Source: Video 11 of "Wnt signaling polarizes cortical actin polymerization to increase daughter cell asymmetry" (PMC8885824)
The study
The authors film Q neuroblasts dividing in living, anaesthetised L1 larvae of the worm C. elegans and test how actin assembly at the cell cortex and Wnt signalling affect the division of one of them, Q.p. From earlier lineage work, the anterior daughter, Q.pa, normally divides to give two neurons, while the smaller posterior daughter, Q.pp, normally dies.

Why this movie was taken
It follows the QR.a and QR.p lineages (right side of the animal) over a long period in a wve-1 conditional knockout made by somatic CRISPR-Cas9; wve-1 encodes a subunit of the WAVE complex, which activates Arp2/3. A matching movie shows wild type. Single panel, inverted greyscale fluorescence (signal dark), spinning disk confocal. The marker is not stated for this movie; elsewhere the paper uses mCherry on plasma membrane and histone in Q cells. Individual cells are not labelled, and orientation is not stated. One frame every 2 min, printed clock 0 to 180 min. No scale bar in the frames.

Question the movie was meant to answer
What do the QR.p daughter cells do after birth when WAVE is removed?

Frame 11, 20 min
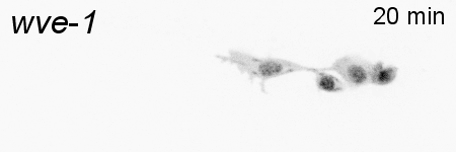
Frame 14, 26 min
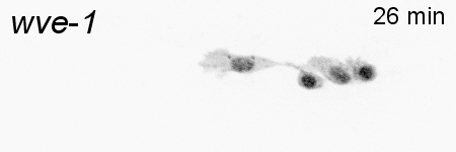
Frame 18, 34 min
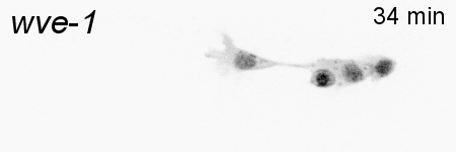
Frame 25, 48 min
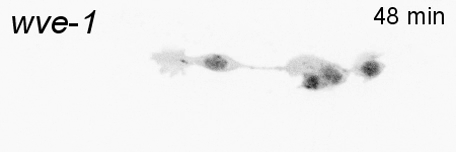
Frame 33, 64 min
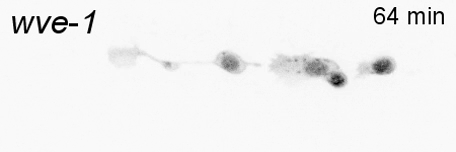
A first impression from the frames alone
QR.pp survives almost three hours, undivided, after a division that is still unequal. Seen: the division leaves QR.pp clearly smaller than QR.pa, yet its nucleus rounds out and it ruffles by 24-30 min, protrudes at 76-82 min, and keeps an evenly speckled, intact nucleus at 154-180 min. Per the notes, the matching wild-type QR.pp fragments at about 150-156 min. Inference: full equality may not be needed to escape death. A modest size gain could cross a threshold, or WAVE loss could act on fate or death separately from size.

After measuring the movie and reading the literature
A doomed worm cell survives without WAVE
In the one filmed worm larva lacking the actin regulator WAVE, the small daughter cell that normally dies within about two and a half hours is still whole and undivided at three hours, which is the result the authors made this movie to show.

What cannot be tested here comes first. The movie has no caspase marker, no volumes and one animal, so it can show that QR.pp lives but not why.

QR.p divides at the start into a larger anterior cell, QR.pa, and a smaller posterior cell, QR.pp, which should die. In this wve-1 knockout, 1 of 1 QR.pp is still whole and undivided at 180 min. I followed it as the rightmost cell. Its nuclear footprint is 281 pixels at 52 min and 232 at 174 min, a slow decline of about a fifth, without condensation or break-up. The same measurement catches death in the 1 wild-type movie: QR.pp shrinks, brightens at 142-148 min, is two specks by 150-152 min and is gone by 158 min. Focus is lost at about 88-106 min but returns, and no frames repeat.

The division is unequal, as the first reader said, but less so than normal: QR.pa is 1.61-1.75 times QR.pp in projected area at 4-6 min, against 2.1-3.3 times in the control. These are one animal each, and later frames are unusable.

None of this is new. The video's caption names QR.pp survival; the text gives 4 of 6 escaping Q.pp cells; Fig. 2e shows apparently this animal to 204 min; Fig. 2d gives a ratio of 1.2, not 1.0; Fig. 3c gives extra neurons in 20% of 109 animals. The paper itself suggests that middle-sized cells survive. PMC9536578 argues a size threshold independently.

The size explanation is plausible but limited. Near-equal division was almost uniform in the paper, yet 2 of 6 filmed Q.pp did not become neuron-like and most animals gained no extra A/PVM neuron; normal-sized Q.pp can survive when death genes fail. Size is thus neither sufficient nor necessary, and one survivor cannot define a threshold. Delay beyond the movie is not excluded.

One detail is not discussed in the paper. The cell touching QR.pp at the end is QR.aa, which slid past QR.pa at about 58-72 min. Wild-type QR.aa is condensed by 94 min and mostly gone by 130 min; here it is present at 180 min. Against reading much into this, its dense area falls to 84 pixels in the last frame, its birth was not filmed, and in the wve-1 QL stills the probable QL.aa is gone by 120 min. The finding under review is sound and ordinary: it is the paper's own result.

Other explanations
1. Delay, not rescue. For: the movie ends only about 30 min after wild-type death; only 20% of adults have an extra neuron. Against: no condensation by 180 min; pair present at 204 min in Fig. 2e. About 20% for this animal.
2. WAVE loss hinders death, engulfment or fate partition apart from size. For: QR.aa, another doomed cell, is still present at 180 min, whereas wild-type QR.aa is condensed by 94 min and mostly gone by 130 min. Against: QR.aa's birth size was not filmed; its dense area falls from 162 to 84 px with a separate 16-px piece at 176-180 min, which may be early decay or focus; in the wve-1 QL stills a small dark cell, probably QL.aa, is seen at 60 min but not at 120 min. About 25% as a contributor.
3. General slowing under imaging. For: QR.pa has not divided by 180 min. Against: nor has it in wild type, where QR.pp died. About 10%.
4. Identity swap with QR.aa. Tracked at 52-82 min without a gap and as two nuclei afterwards; both cells persist, so a swap would not remove survival. Under 5%.

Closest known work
PMC8885824 (opened): the source; same movie, result and size reading. Nothing is left as new for QR.pp.
PMC9536578 (opened, passages): nearest independent paper; a 'lethal' size threshold for doomed neuroblast daughters, with QL.pp scored. Differs: ced-3, ect-2 and pig-1, not WAVE.
PMC11125515 (opened, passages): Q.a and Q.p area ratios and survival of Q.aa and Q.pp in nmy-2, toe-2 and pig-1 mutants. Differs: the passages read hold no WAVE data.
PMC11245309 and PMC12131072 (abstracts only): NuRD segregation and survival; embryo size and apoptosis.
Left over after these: only late persistence of QR.aa in this one wve-1 animal, outside the given finding.

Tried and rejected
Artefacts: no repeated frames, temporary focus loss only. Swap of QR.pp and QR.aa: no evidence. Misassigned neurite in Fig. 2e: the broad process runs over QR.aa toward QR.pp at 152-164 min, but seems to join QR.aa at 122 and 178-180 min; not claimed. General survival of Q.aa: weakened by Fig. S3d. Areas after 6 min: watershed leaks between the sisters. A check was washed out by its gain and not used. No literature on Q.aa survival after WAVE loss was found in the titles and abstracts searched.

